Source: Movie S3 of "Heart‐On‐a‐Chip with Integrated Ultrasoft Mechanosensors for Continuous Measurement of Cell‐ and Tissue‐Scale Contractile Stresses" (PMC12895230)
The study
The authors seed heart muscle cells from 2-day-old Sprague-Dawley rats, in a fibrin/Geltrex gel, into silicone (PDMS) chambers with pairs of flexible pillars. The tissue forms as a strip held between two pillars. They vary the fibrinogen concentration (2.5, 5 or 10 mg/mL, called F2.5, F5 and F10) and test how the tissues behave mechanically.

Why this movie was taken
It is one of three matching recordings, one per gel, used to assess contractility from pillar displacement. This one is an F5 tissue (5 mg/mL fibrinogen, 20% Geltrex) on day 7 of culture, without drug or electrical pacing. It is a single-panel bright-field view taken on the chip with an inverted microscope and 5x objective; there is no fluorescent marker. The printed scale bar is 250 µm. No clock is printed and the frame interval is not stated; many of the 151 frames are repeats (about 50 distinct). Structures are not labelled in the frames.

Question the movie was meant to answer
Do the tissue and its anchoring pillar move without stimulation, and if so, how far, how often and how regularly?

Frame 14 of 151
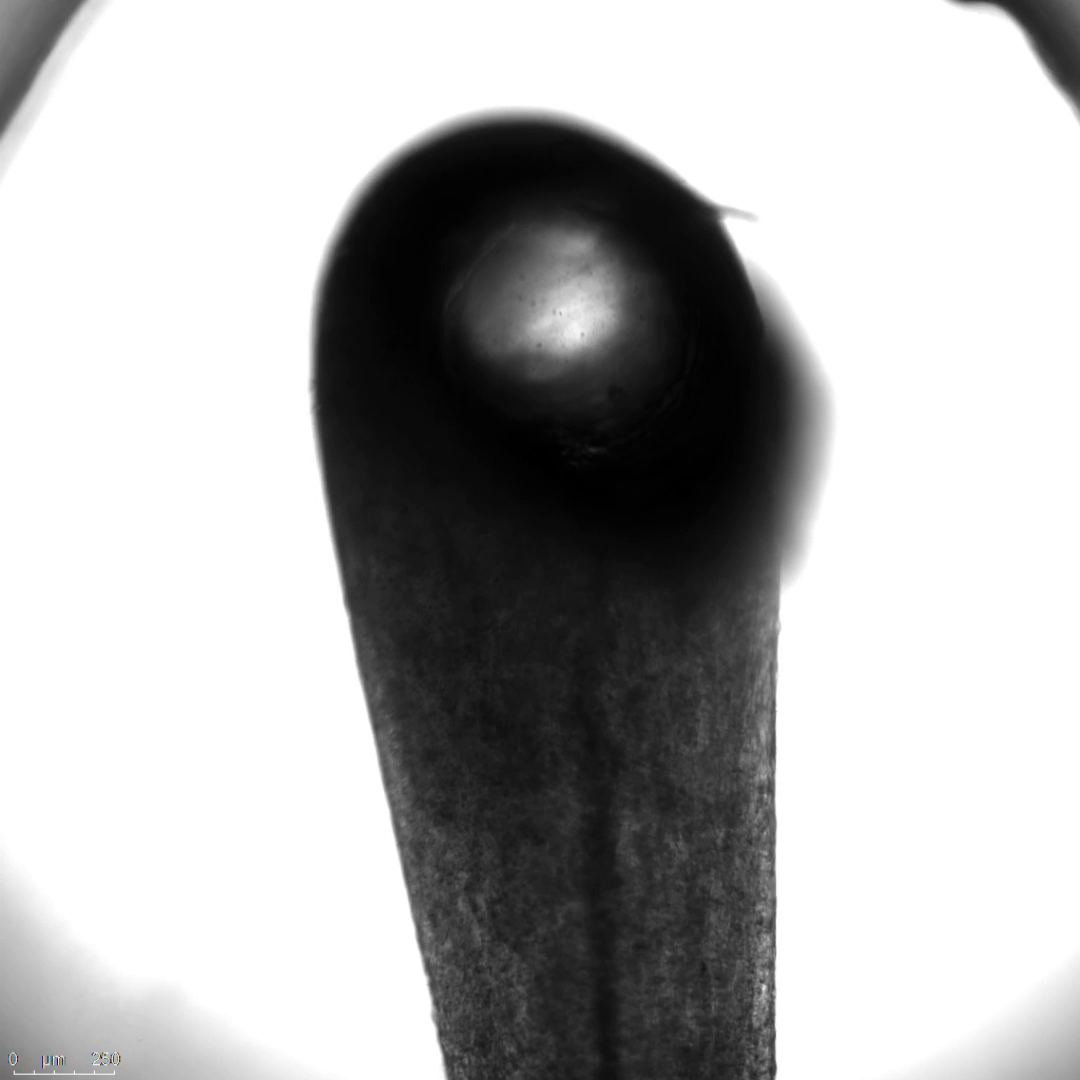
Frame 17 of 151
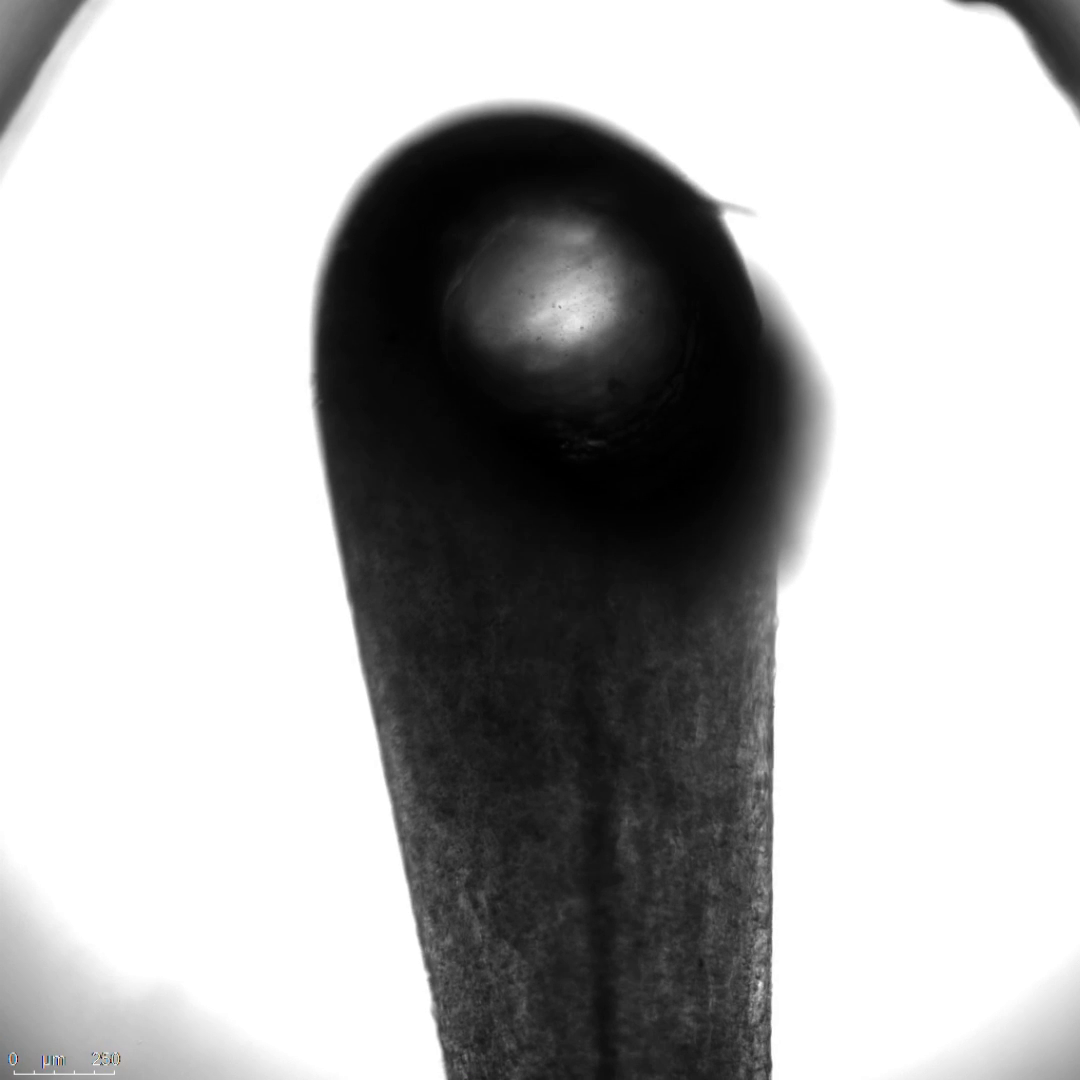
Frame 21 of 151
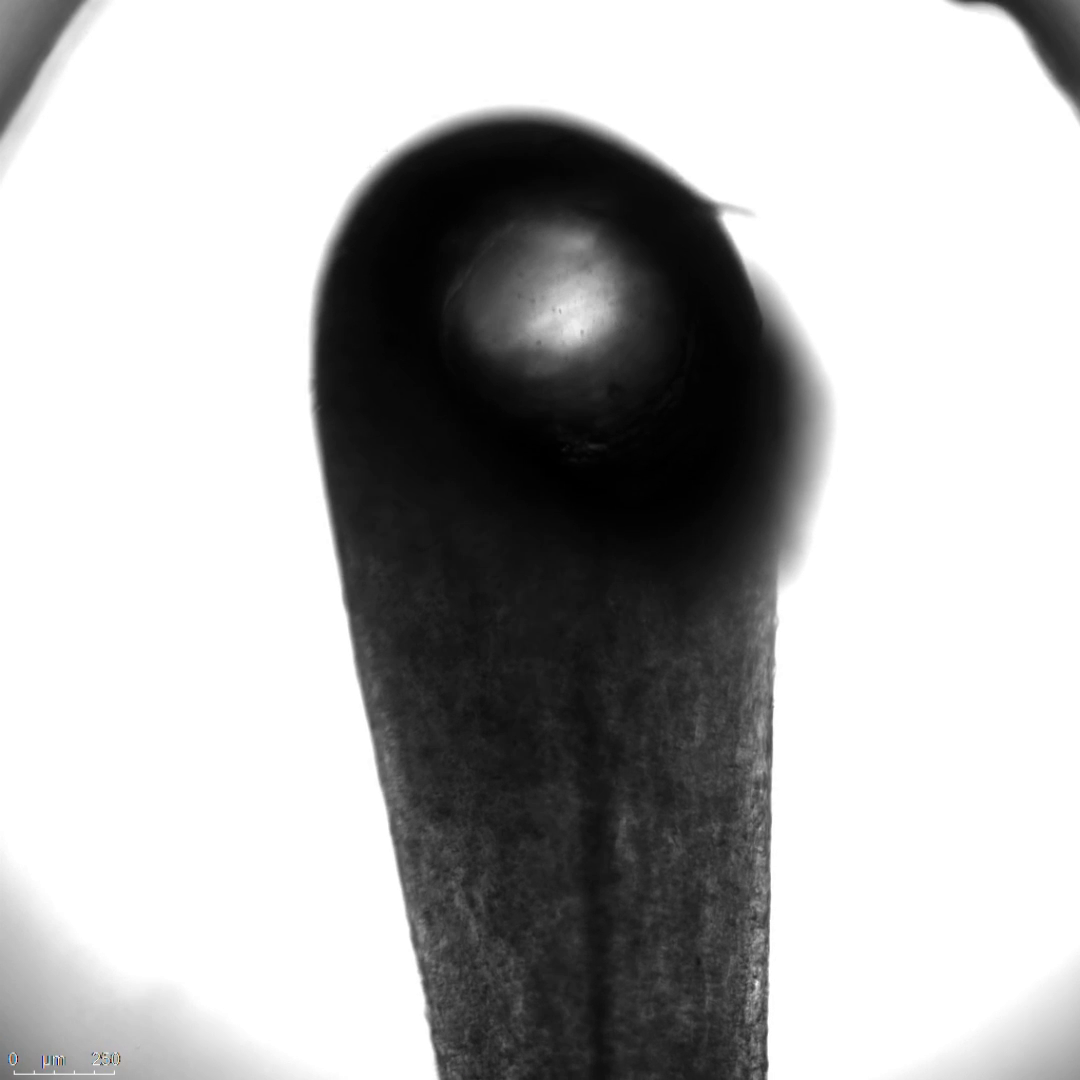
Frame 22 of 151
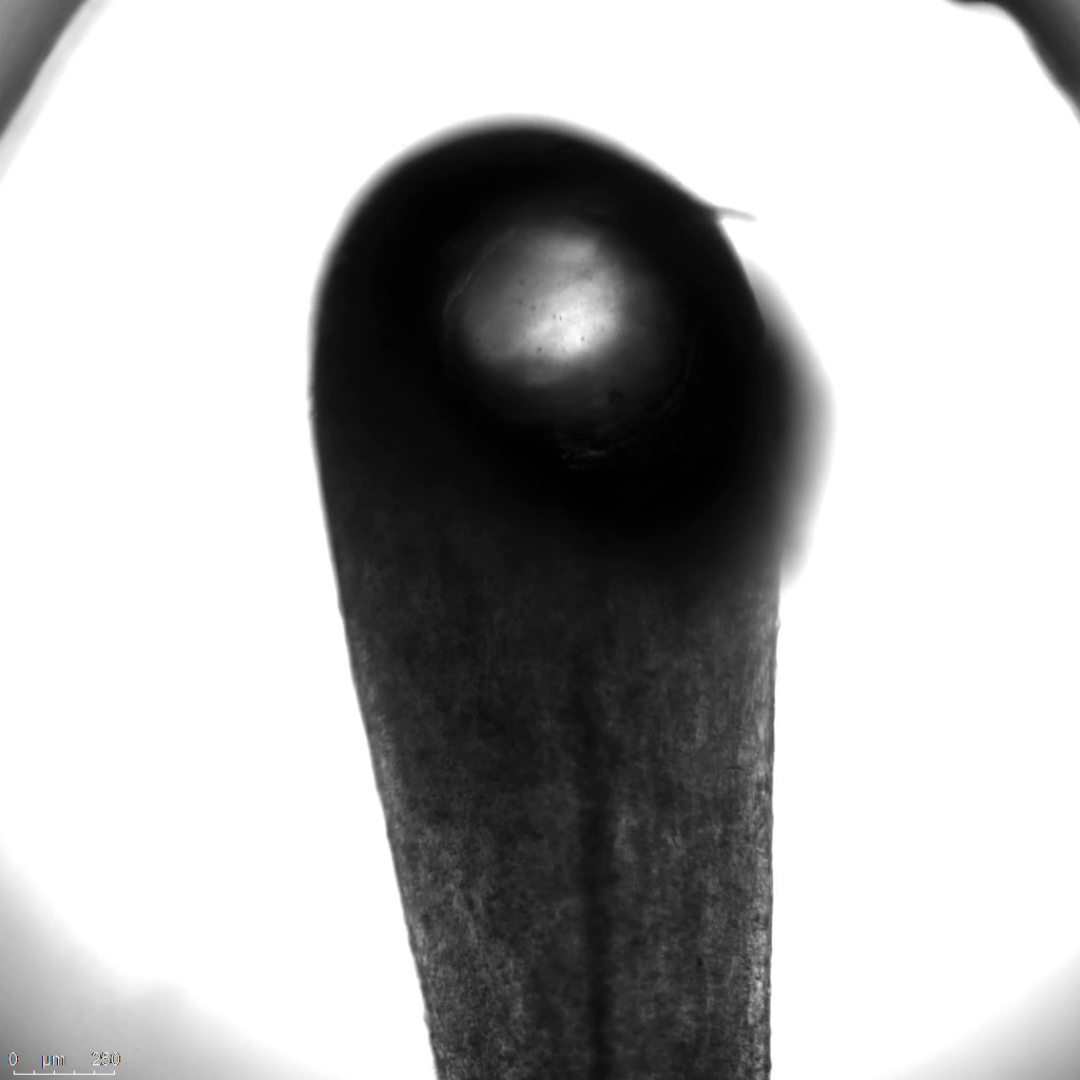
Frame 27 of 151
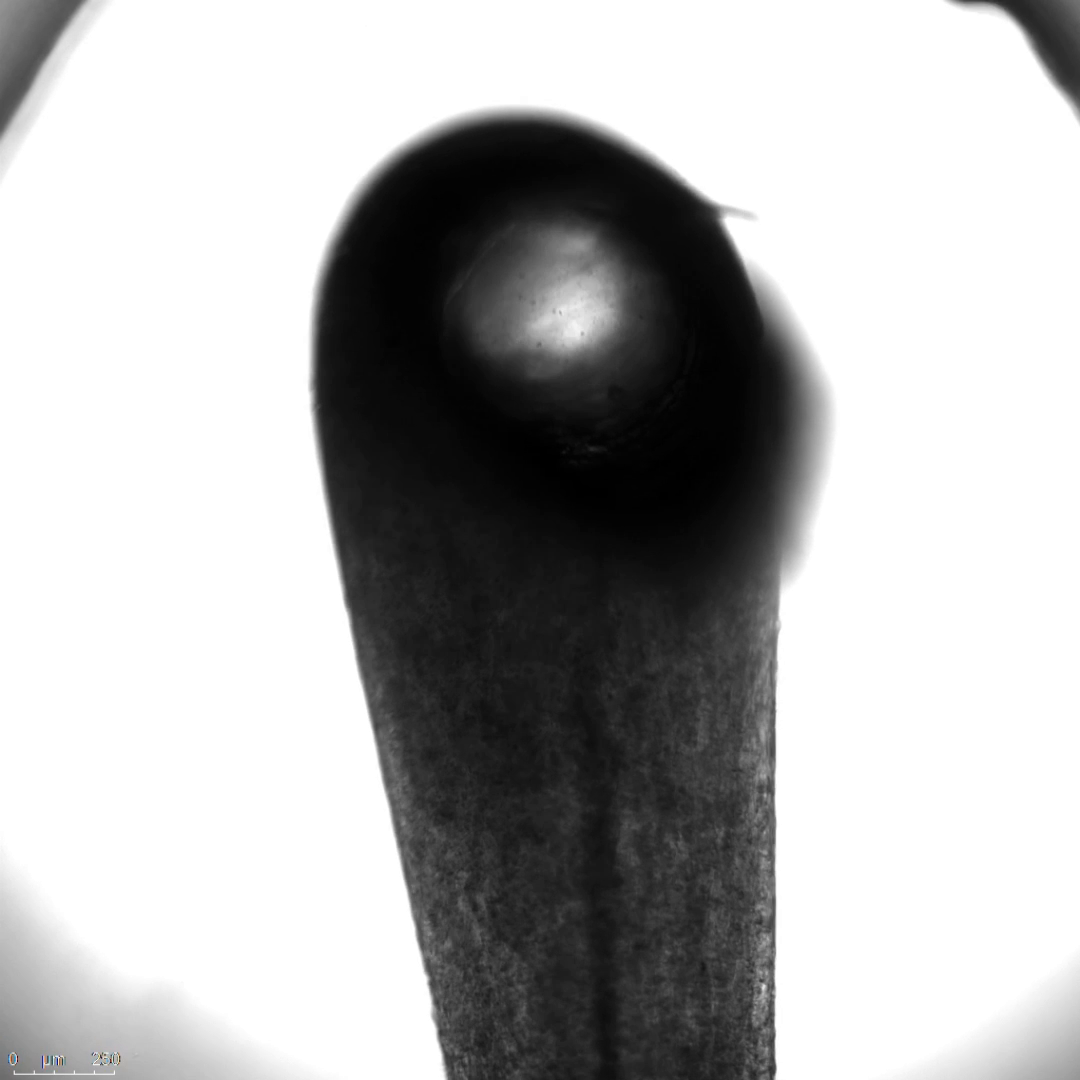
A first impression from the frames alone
A sideways swing leads the pillar in both contraction and relaxation. Seen: near frames 44 and 56 the sloping flank swings out when the pillar has barely moved. Near frames 37 and 61 it begins its return while the pillar is still near peak. The lead is about one real image and repeats in all five beats. Inference: simple viscous lag behind the pillar pull would make the swing late, not early. A part of the strip that activates and releases first, or an oblique pull from the unseen pillar, fits better. Pillar force alone would miss this.

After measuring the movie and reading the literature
Beating heart strip swings sideways before pillar moves
In one lab-grown strip of rat heart muscle, in all 12 beats filmed, the lower part of the strip swings a few micrometres sideways about a tenth of a beat before its visible pillar moves, but why it does so cannot be told from this view.

The deciding tests cannot be run here: the far pillar is out of view, nothing was paced, and there is no calcium or voltage signal from this tissue. What follows is a confirmed timing fact in one tissue, with its cause open.

A strip of neonatal rat heart muscle pulls on a soft pillar. The first reader saw its sideways swing run ahead of the pillar. With the duplicate in every fifth frame removed, 121 images and 12 beats remain. Lower-strip texture (rows 900 and 970) leads the pillar in 12 of 12 contractions and 12 of 12 relaxations. At one patch the lead is 1.1 and 1.0 images, about 0.11 of a 9.87-image beat. Two measures on the pillar itself agree within 0.08 image. The lead is not universal: 26 of 43 patches show it in both phases, 4 do not, and 13, mainly on the right, cannot be scored.

The strip's outline separates two motions. Edge width keeps near step with the pillar (0-7 degrees), while the centre line leads by 4 degrees at row 500 and 74 near the image bottom. The centre line precedes the width in 12 of 12 contractions at all seven rows. In the lower strip the same patches move sideways early and lengthwise late, which a rolling shutter cannot do. The chamber is still, and interior texture shows the lead too.

The cause is less clear than I first wrote. Growth towards the image bottom suggests a drive from the unseen strip or far pillar, near the reader's "oblique pull". But texture lead is not monotonic near the visible pillar, texture-based widening lags at the bottom in 12 of 12 beats, and the zone beside the visible pillar shortens early in 9-12 of 12 contractions, depending on column. Some left columns are early too. So early action by a visible part, the reader's other reading, remains possible. I put an off-field source at about 0.55.

Repetition is poor. None of three other tissues leads in both phases at every patch; one, F10, does so at its far patch, in 4 beats. F2.5 and control S8 are coarse tests.

The source paper tracks pillars; I found no lateral swing or lag in the text passages, Figures 1, 2 and 4-7, or the supplement text. Off-axis modes and regional asynchrony are already quantified in cardiac microbundles, and end-paced tissue can carry a wave while both posts move together. What remains new is modest: the phase of a sideways swing relative to the pillar in one strip.

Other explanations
(a) A visible part activates and releases first. Not excluded: the pillar-adjacent gap shortens early and some left columns lead by 0.5-0.9 with small amplitude. Against a lower or right flank doing so: width is not early there by edges or texture, and most right columns shorten 0.1-0.35 late, though column 700 from row 620 to 830 leads by 0.12/0.34 and some others lead slightly at relaxation. About 0.25 (raised from 0.1).
(b) Rolling shutter: would shift every signal in a row alike, but x leads, y lags and width is near phase in the same rows. Under 0.03.
(c) Duplicate frames: removed; all signals come from the same images. Under 0.02.
(d) Sloping-edge illusion: interior texture shows the lead. Under 0.05.
(e) Stage or chamber motion: 0.06 px. Under 0.02.
(f) Lossy pillar lagging tissue force: predicts early width and lengthwise motion too; edge width leads by only 0-7 degrees and y lags. It may add a little; about 0.05 as main cause.
(g) Out-of-plane tilt or focus: patch correlation is high (median 0.88-0.98), but a single view cannot exclude it. About 0.1.

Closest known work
Nearest: PMC13492994 (opened in passages), 670 microbundles: strain-peak asynchrony, lateral and rotational displacement modes at peak contraction. Same: off-axis motion and regional timing differences are quantified. Left as new: the timing of a centre-line swing relative to the pillar, in both phases, in one tissue.
PMC8828044 (opened in passages): end-paced fibrin heart tissue has a calcium wave crossing 8 mm in about 50 ms, yet both posts moved synchronously at 100 fps; says some dyssynchrony is likely in spontaneously beating tissue. Differs: no sideways phase in what I read.
PMC10965069 (opened in passages): pillar versus full-field tracking shows heterogeneous motion. No lead found in passages read.
PMC6895104 (opened in passages): beat propagation and opposing shear from tracked motion; no pillars in what I read.
PMC9009597 (opened): the search passages held nothing relevant.

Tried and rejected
Rejected: rolling shutter, duplicate frames, edge-slope illusion, stage motion. Inconclusive: local axial-strain timing is mixed; the F5 calcium lag map shows no clear delay inside the strip, but is probably another tissue and was coarse. Withdrawn from my first draft: that widening is exactly in time with the pillar (edges only; bottom texture lags), that the swing hinges at the visible pillar, and that no visible zone shortens early. Weak repeats: F2.5 has about 5 images per beat; S8 beats span about 4 images and its pillar moves 4 px. Absolute time is unresolved: one image is 42 ms at an assumed 30 fps file rate, or about 99 ms if the clip is the 12 s of Figure 4B, so the roughly 1.1-1.4-image lead is about 45-135 ms.

